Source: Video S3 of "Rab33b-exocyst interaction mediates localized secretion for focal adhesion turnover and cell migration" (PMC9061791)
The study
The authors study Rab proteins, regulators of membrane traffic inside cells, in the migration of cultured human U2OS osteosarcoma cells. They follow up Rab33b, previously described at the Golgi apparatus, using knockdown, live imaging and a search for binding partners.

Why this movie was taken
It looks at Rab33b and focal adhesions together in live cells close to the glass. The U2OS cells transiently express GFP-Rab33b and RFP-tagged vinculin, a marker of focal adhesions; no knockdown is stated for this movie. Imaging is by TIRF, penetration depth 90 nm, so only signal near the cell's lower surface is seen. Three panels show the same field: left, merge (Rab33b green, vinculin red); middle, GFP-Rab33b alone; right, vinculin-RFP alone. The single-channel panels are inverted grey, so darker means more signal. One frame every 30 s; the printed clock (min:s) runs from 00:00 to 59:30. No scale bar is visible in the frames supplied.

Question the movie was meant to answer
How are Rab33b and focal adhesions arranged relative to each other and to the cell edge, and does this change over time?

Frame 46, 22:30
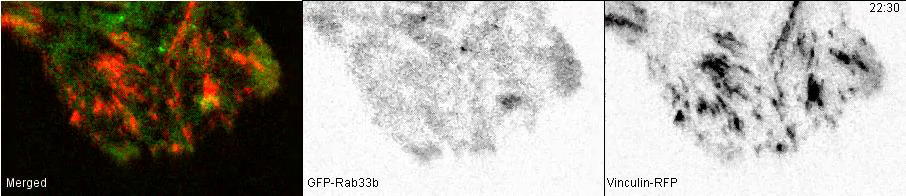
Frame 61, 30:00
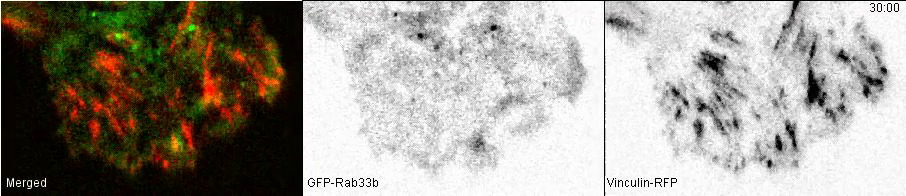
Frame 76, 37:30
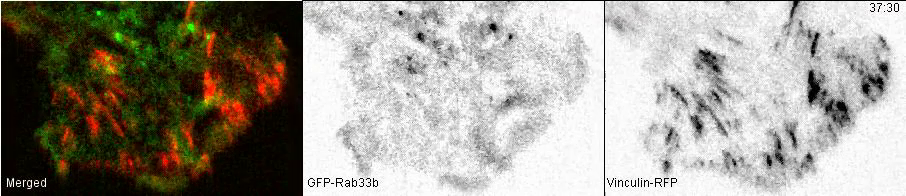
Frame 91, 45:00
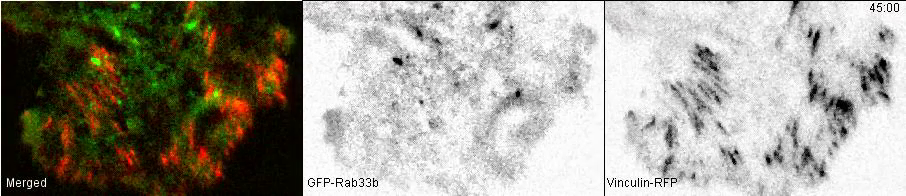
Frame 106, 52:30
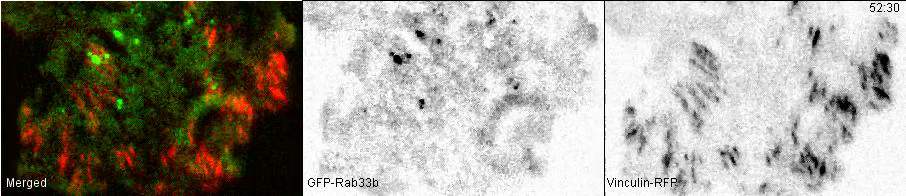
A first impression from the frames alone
A refilled notch is bridged over and leaves an enclosed, marker-poor lacuna that lasts about half an hour. Seen: the zone begins as the open recess between the forward lobe and the large plaque. By about 27:00-28:30 a thin marked strip joins the forward streak to the small adhesions beyond the large plaque. The ground behind it stays dark, with Rab33b near the level of bare glass, until 59:30. Known: cells can span non-adhesive gaps with bridging lamellae or arcs. Inference: two protruding arms may have closed around glass the ventral membrane never gripped, leaving an arch, or even a through-hole. The notes attribute the zone to lifted membrane but do not trace it to a trapped notch. A stable lacuna on apparently uniform glass, with a distinct border, would be a neat way for a cell to inherit its outline.

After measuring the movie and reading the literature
Rab33b-poor crescent marks the cell's old edge
In one migrating cell, a crescent almost free of Rab33b stays under the cell for about half an hour just outside a former cell edge, but faint vinculin signal crossed most of it before the bright strip in front formed, so it does not look like bare glass trapped between two closing arms.

A cell that advances unevenly has recesses in its outline. The first reader proposed that one recess was closed off by two protruding arms, leaving glass never gripped. The decisive test, a membrane dye or z-stack, does not exist for this movie. What can be tested is the order in which ground lit up.

A real structure is there. Below the large vinculin plaque lies a crescent, roughly 2 by 5 um, very poor in Rab33b. It starts as an open recess, is fronted by a strip that brightens from about frame 45, and is enclosed from frame 67 to the end. Late on, its Rab33b cannot be told from blur. Its inner border lies on the cell edge of frame 23 and shifts by no more than 5 px in the next 48 min. The other candidate, between plaque and right lobe, was covered first and then dimmed.

The trapped-notch account does poorly in the vinculin channel. Median arrival is frame 33 in the inner right crescent, 41 in the inner left, 48.5 at the strip and 62.5 further south, an order kept at every threshold tried. Closing arms would give the reverse. In the inner right, blur predicts 8-10 units at frames 36-44 where 20-33 are measured. An automatic search found one other recess that became enclosed; it too was lit before the ground in front of it, making 2 of 2, both in this cell.

Some measurements pull the other way. The inner left is less clear: 59-81% of its pixels lit before the strip and 10-26% never passed the higher thresholds, so a small skipped pocket remains possible. Inner-right vinculin later falls towards blur and falls relative to the cell body, which would suit later lifting. My first blur model did not show the excess, because it counted the zone itself as a source.

I favour ordinary protrusion from a paused edge (about 75%): a faint sheet goes out, adhesions form ahead, Rab33b fills in there, and dense ground behind keeps its outline. That the sheet is thin lamella is inference. Why Rab33b is scarce is untested; fresh ground elsewhere reaches a median of 30 units, the crescent 7.

The authors picture the region in Supplementary Figure 2a but mark vesicles only. The other three movies cannot test it. The nearest opened paper, PMC2535565, already has sheet-first advance with adhesions setting an inner boundary. What remains is one long-lived Rab33b-poor band in one cell, so interest is low.

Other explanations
1. Trapped, never-gripped glass (reader's arch or hole). For: Rab33b near glass; border equals old edge; open recess becomes enclosed. Against: vinculin 2 to 4 times predicted blur in the inner right from frame 34 to 61, and inside-out order in 2 of 2 recesses. About 5% for the whole crescent; about 20% that a small pocket in the left corner was skipped.
2. Covered first, then lifted later. For: inner-right vinculin falls from about 30 (frame 71) to about 15 (frames 111-117), and from 0.49 to 0.35 of body level, so bleaching or overall loss does not explain all of it. Against: inner-left rises from 0.31 to 0.60 of body. About 20%, compatible with the best explanation for the early frames.
3. Scattered light mimicking cover. Against: fitted blur 7-14 where 15-34 is measured in the inner right; contour advances as a front. About 5%; weaker exclusion in the inner left, where late signal is only 1.4 to 1.9 times blur.
4. Local coating defect. Not testable here; the vinculin veil crosses the border. Under 10%.

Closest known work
Nearest: PMC2535565 (opened, passages): in spreading cells adhesions first form in the lamellipodium and the lamellipodium/lamellum boundary advances to them. Same: sheet first, adhesions form ahead, adhesions define an inner boundary. Differs: it follows actin flow; no marker-poor band left at a former edge in the passages read.
PMC7511357 (opened, passages): protrusions bridge micron-scale gaps in patterned matrix. Same: sheet spanning ground between adhesions. Differs: engineered gaps.
PMC8185649 (opened, passages): WAVE complex at saddle curvature, self-straightening edges, sealing of transcellular holes. Same: concave edges fill. Differs: real holes, which are not supported here.
PMC4167701 (not opened, abstract only): lamellipodium advance and filopodia adhesion maturation; loosely related.
Left as new: only that Rab33b stays low for about half an hour in a band outside a former edge, in one cell. My 10 searches found no report of it.

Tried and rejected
Zone A as the lacuna: rejected, bright in both markers at frames 21-30 before dimming. First blur model took pixels inside the zone as sources and predicted vinculin near the measured level; this went against my reading and was refitted with the crescent excluded, where the excess appears. Most other late Rab33b-poor holes formed on ground once bright in Rab33b, so ordinary dimming is common in this cell. Persistently Rab33b-poor newly covered patches: 7 listed, including noise or edge patches, so low Rab33b on fresh ground is not unique to the crescent. The enclosed-recess search used a 40-frame look-back, so its listed end of the crescent at frame 89 is a limit of the method. One script failed and was rerun.

